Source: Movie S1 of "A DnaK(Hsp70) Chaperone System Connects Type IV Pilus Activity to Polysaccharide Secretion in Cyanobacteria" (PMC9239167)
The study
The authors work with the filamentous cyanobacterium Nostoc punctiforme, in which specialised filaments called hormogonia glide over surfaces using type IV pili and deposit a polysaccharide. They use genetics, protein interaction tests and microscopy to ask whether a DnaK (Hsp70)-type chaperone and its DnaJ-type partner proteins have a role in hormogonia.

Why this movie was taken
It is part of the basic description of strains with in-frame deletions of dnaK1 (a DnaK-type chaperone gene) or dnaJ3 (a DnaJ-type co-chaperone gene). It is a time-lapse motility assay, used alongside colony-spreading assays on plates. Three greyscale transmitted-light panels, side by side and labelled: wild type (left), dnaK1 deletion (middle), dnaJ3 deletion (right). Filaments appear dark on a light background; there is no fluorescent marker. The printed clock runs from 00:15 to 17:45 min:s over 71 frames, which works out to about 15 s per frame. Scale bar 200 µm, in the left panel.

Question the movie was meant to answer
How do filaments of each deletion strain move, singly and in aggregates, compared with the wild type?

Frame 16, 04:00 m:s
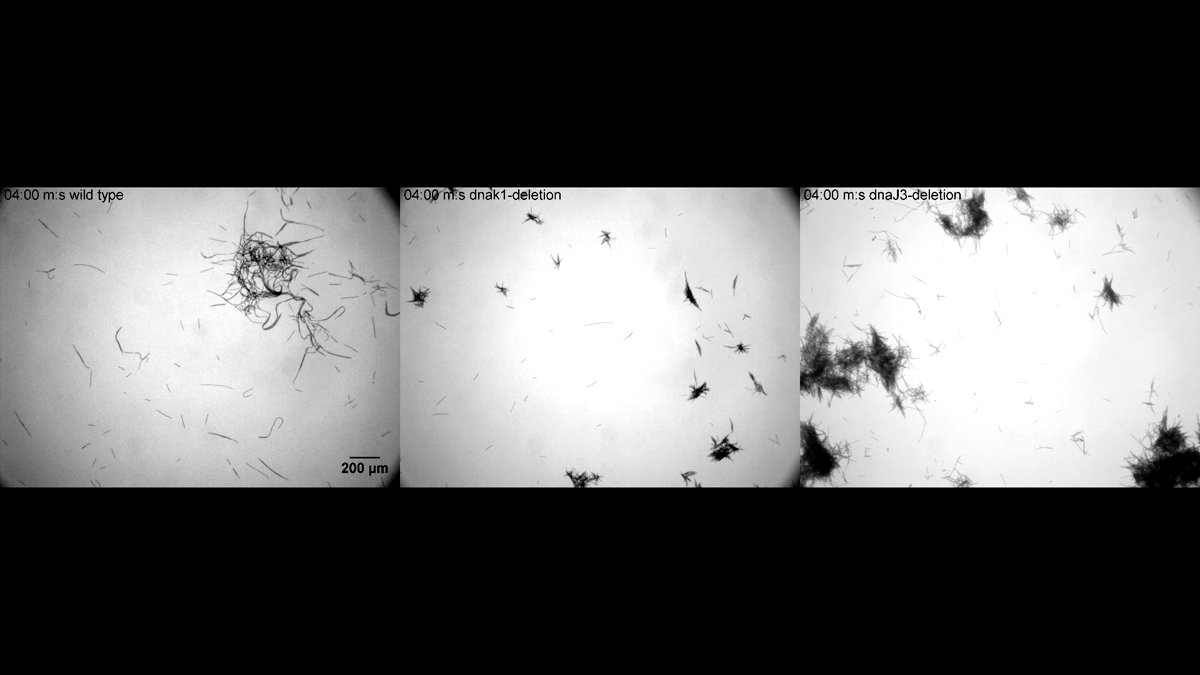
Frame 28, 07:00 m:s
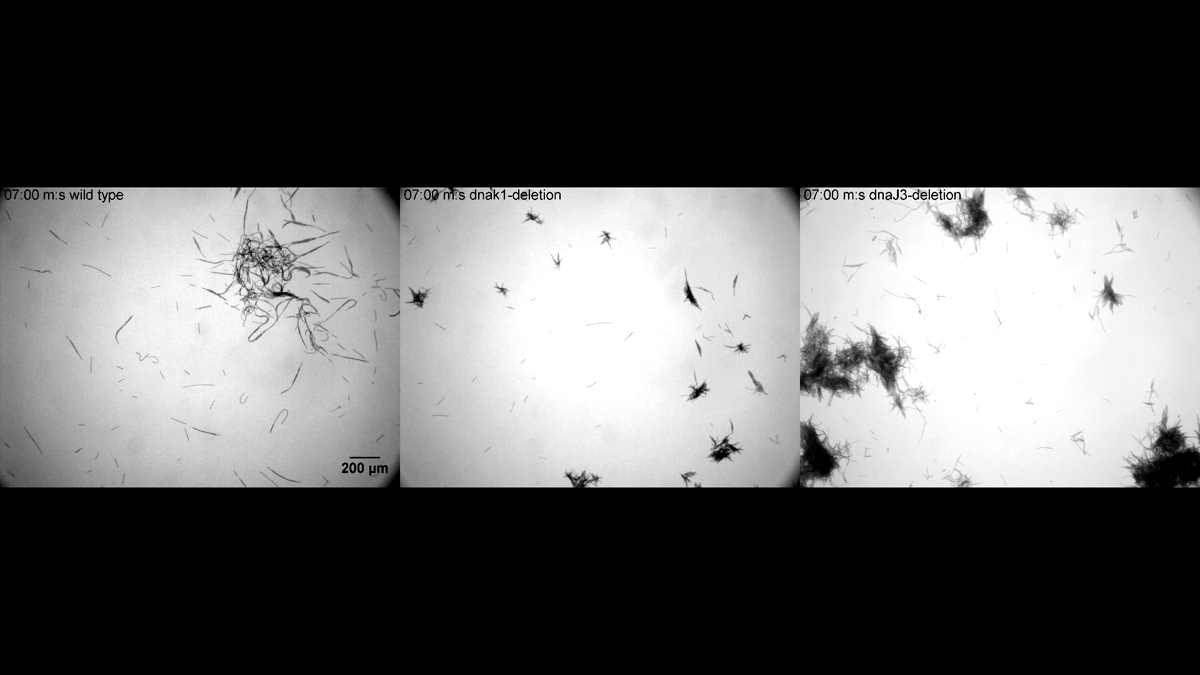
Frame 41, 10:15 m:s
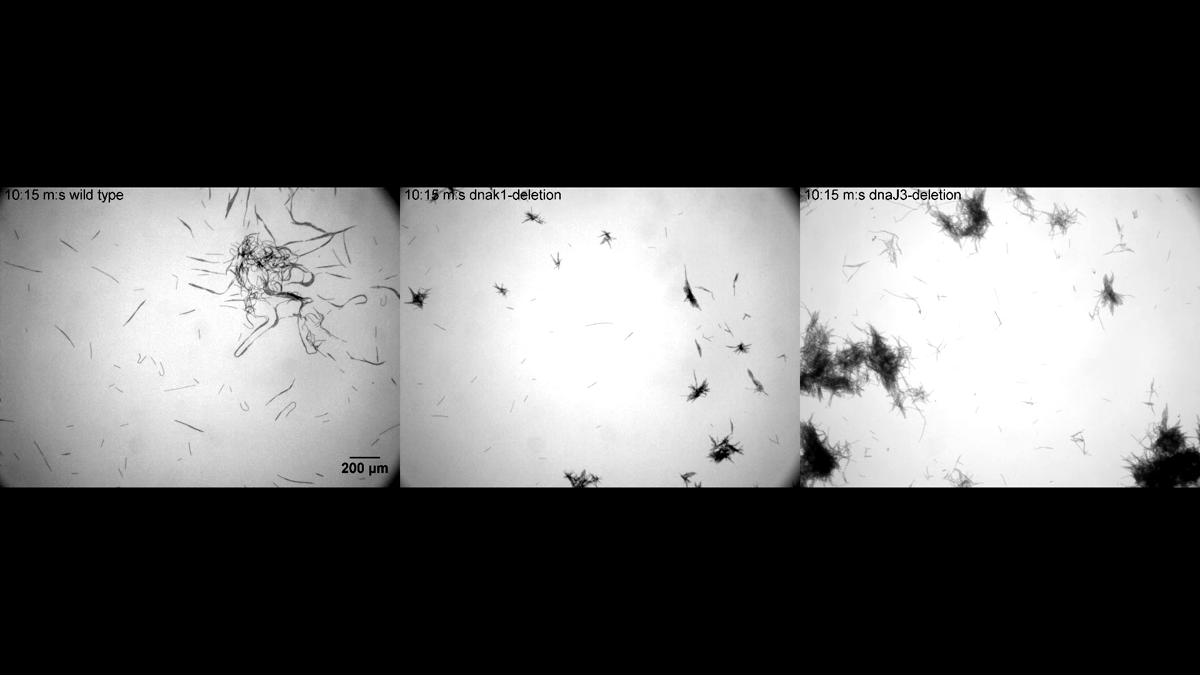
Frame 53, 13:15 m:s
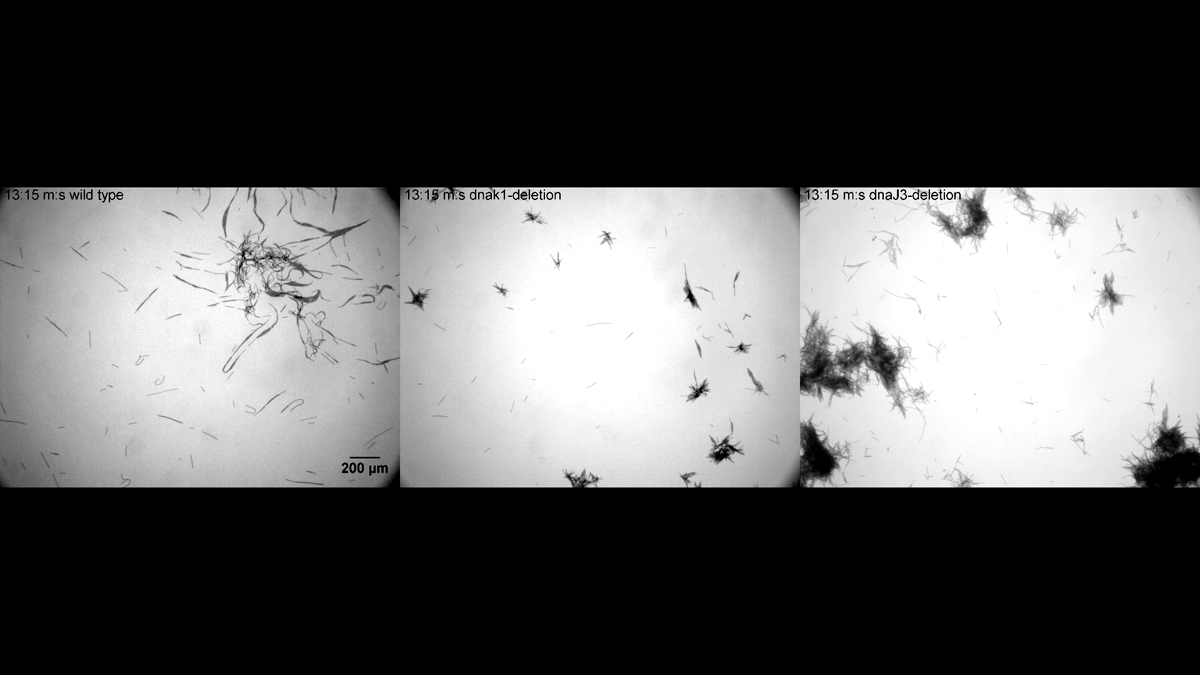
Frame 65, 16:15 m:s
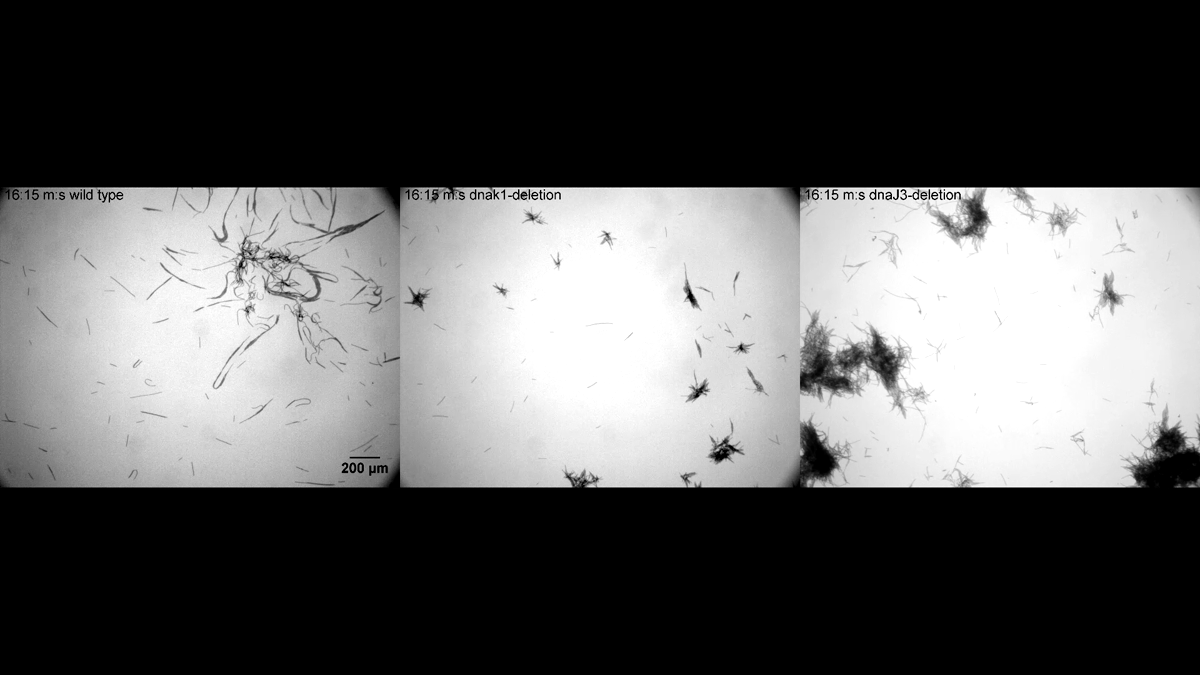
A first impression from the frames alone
Bend-first travel recurs, in bundles and in a single filament. Seen: the large U below the core narrows into a hairpin and runs bend-first, and the hairpin beside the arm does the same. A further hairpin, not followed in the notes, emerges on the arm-facing side of the core around frames 47-49 and advances steadily to the end, at roughly 0.6 µm/s by eye. At least one hooked single filament also leads with its bend. Known: pili normally pull a filament along its own axis with a tip leading. Inference: a bend-led unit needs both limbs driving toward the bend, or one limb pushing while the other trails. If both limbs of one chain drive, polarity must be reversed along it. If they are separate chains, the bend is a meeting place for followers. Recurrence suggests a stable travelling mode and not an accident of one tangle.

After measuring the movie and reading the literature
Folded bacterial filaments glide with the bend leading
In one wild-type Nostoc field, several folded filaments and bundles glide for minutes with the fold in front, and in the ones that could be tested both arms advance together, with little or no feeding round the bend for most of the time.

What cannot be tested comes first. The movie has no marker for pilus polarity, about two cells fit in a pixel, and there is no second wild-type field. The motion can be measured; its drive can only be inferred.

Nostoc hormogonia are moved by pili at the leading pole of each cell, so a filament should glide along its axis tip first. The first reader saw folded units travelling fold first. That is confirmed in three of three hairpins and three tracked open-field objects, all in one wild-type field.

The large hairpin below the core advances at 0.70 µm/s for 50 frames. Dense patches 47-270 µm behind the bend, in both limbs, keep their distance from it with a median slip of 0-0.02 µm/s; farther back slip reaches about 0.04-0.07. The front keeps going after a gap opens in one limb. The arm and arm-side hairpins move at 0.42 and 0.58 µm/s, but their limbs were not tested.

In the open field both ends are visible. A 139 µm U keeps near-equal arms for 35 frames while its track curves. A 290 µm hook moves both ends toward the bend throughout; it first passes 0.06-0.11 µm/s from long arm to short, then settles with ends at 0.25-0.27 µm/s and almost no transfer. A third, J-shaped object also has both ends approaching the bend, but its arm change depends on how the bend is located. Two control objects gliding tip-first round a fixed bend give 0.37-0.55 µm/s in the same measurement, so it detects feeding when it occurs. In the survey 20 of 25 strongly bent windows were bend-led, but they come from about six objects; 447 of 504 straighter windows were tip-led. Drift is negligible.

Cells flowing round the bend therefore fails as the main account, and drive from both limbs is the best inference, about 70%. Against it stand the unequal end speeds in the U, the J and the early hook, which leave room for one limb being partly carried. Reversed polarity within one chain is not shown. Bent objects are longer than typical straight ones, the U emerges from a three-way junction, and the hook has a denser, probably doubled segment, so two hormogonia meeting head to head are at least as likely. "Single filament" remains unproven.

The source paper does not describe the behaviour in the text and figures examined. In Pseudanabaena, U- or horseshoe-shaped single filaments are said to move autonomously, and Fluctiforma filaments with uncoordinated ends form plectonemes. What is left as new is the case in Nostoc and the measurement. Imaging tagged HmpF or DnaK1 in both limbs of a U would decide.

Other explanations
1. Ordinary tip-led motion round a curved track. Against: both ends approach the bend in 4 of 4 tested units, and controls show what track-following looks like. For: early A transfers 0.06-0.11 µm/s; 2 of 25 bent windows are tip-led. About 5% as the whole account.
2. One limb drives, the other is carried. For: unequal ends in early A, B and C; C's arm change is unsettled. Against: equal late ends in A, co-moving front limbs in the large hairpin. About 20%.
3. One continuous filament with reversed polarity in its halves (a version of the favoured mechanism). For: constant length and no visible break in B. Against: unusual length, junction origin. About 20%.
4. Followers pushing a bent leader. For: trailing bundles in the same limbs. Against: the front of the large hairpin keeps its speed after a gap opens behind one limb, though the other limb stays connected until late; free U shapes have no followers. Under 10%.
5. Flow, drift or focus. Against: shifts up to 0.35 px, neighbours move in different directions, mutants stay put. About 1%.

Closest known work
Nearest, PMC8365994 (passages read; its Fig 3g not viewed): Pseudanabaena NIES-4403. Some filaments move against the lateral axis to form a U-shape, and even U- or horseshoe-shaped single filaments move autonomously; comet-like clusters are proposed to start from top-covered bundles made by bending or collision. Same: U-shaped units that move. Left as new: the case in N. punctiforme, and the arm-length and landmark measurement with tip-led controls; I found no such test in the passages read.
PMC12286601 (opened): Fluctiforma draycotensis filaments, mostly >400 µm, buckle and form plectonemes when their ends lose coordination. Same: ends moving independently. Differs: twisted loops after reversal, not open hairpins.
PMC11178357 (passages): self-buckling against obstacles.
PMC4284469 (passages): U-shaped bundles from growth on agar.
PMC12288463 (passages): review; pili at leading poles, movement along the long axis; no bend-led travel found.
Ten searches.

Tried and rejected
Extreme-point tracking left the arm hairpin and gave a false 1.15 µm/s, and was noisy on the arm-side hairpin; replaced by ridge-profile tracking. The first track of B was unusable (length SD 68 µm) and apex-by-chord misplaced A's apex, giving late arm changes of +0.11/-0.10; replaced by a higher threshold and a half-turn apex. For A, the curvature-window apex agrees with the half-turn apex: late -0.019/+0.026. For C the two rules and frame ranges disagree, so C is not counted as near-zero transfer. Object V at about (140,360) was too small to score. The mutant overlap index (0.98-1.0 against 0.68-0.74 wild type) shows coarse mobility only. A's density profile gave no landmark that could be followed through the bend. Not possible: other fields, cell-scale tracking, polarity markers.

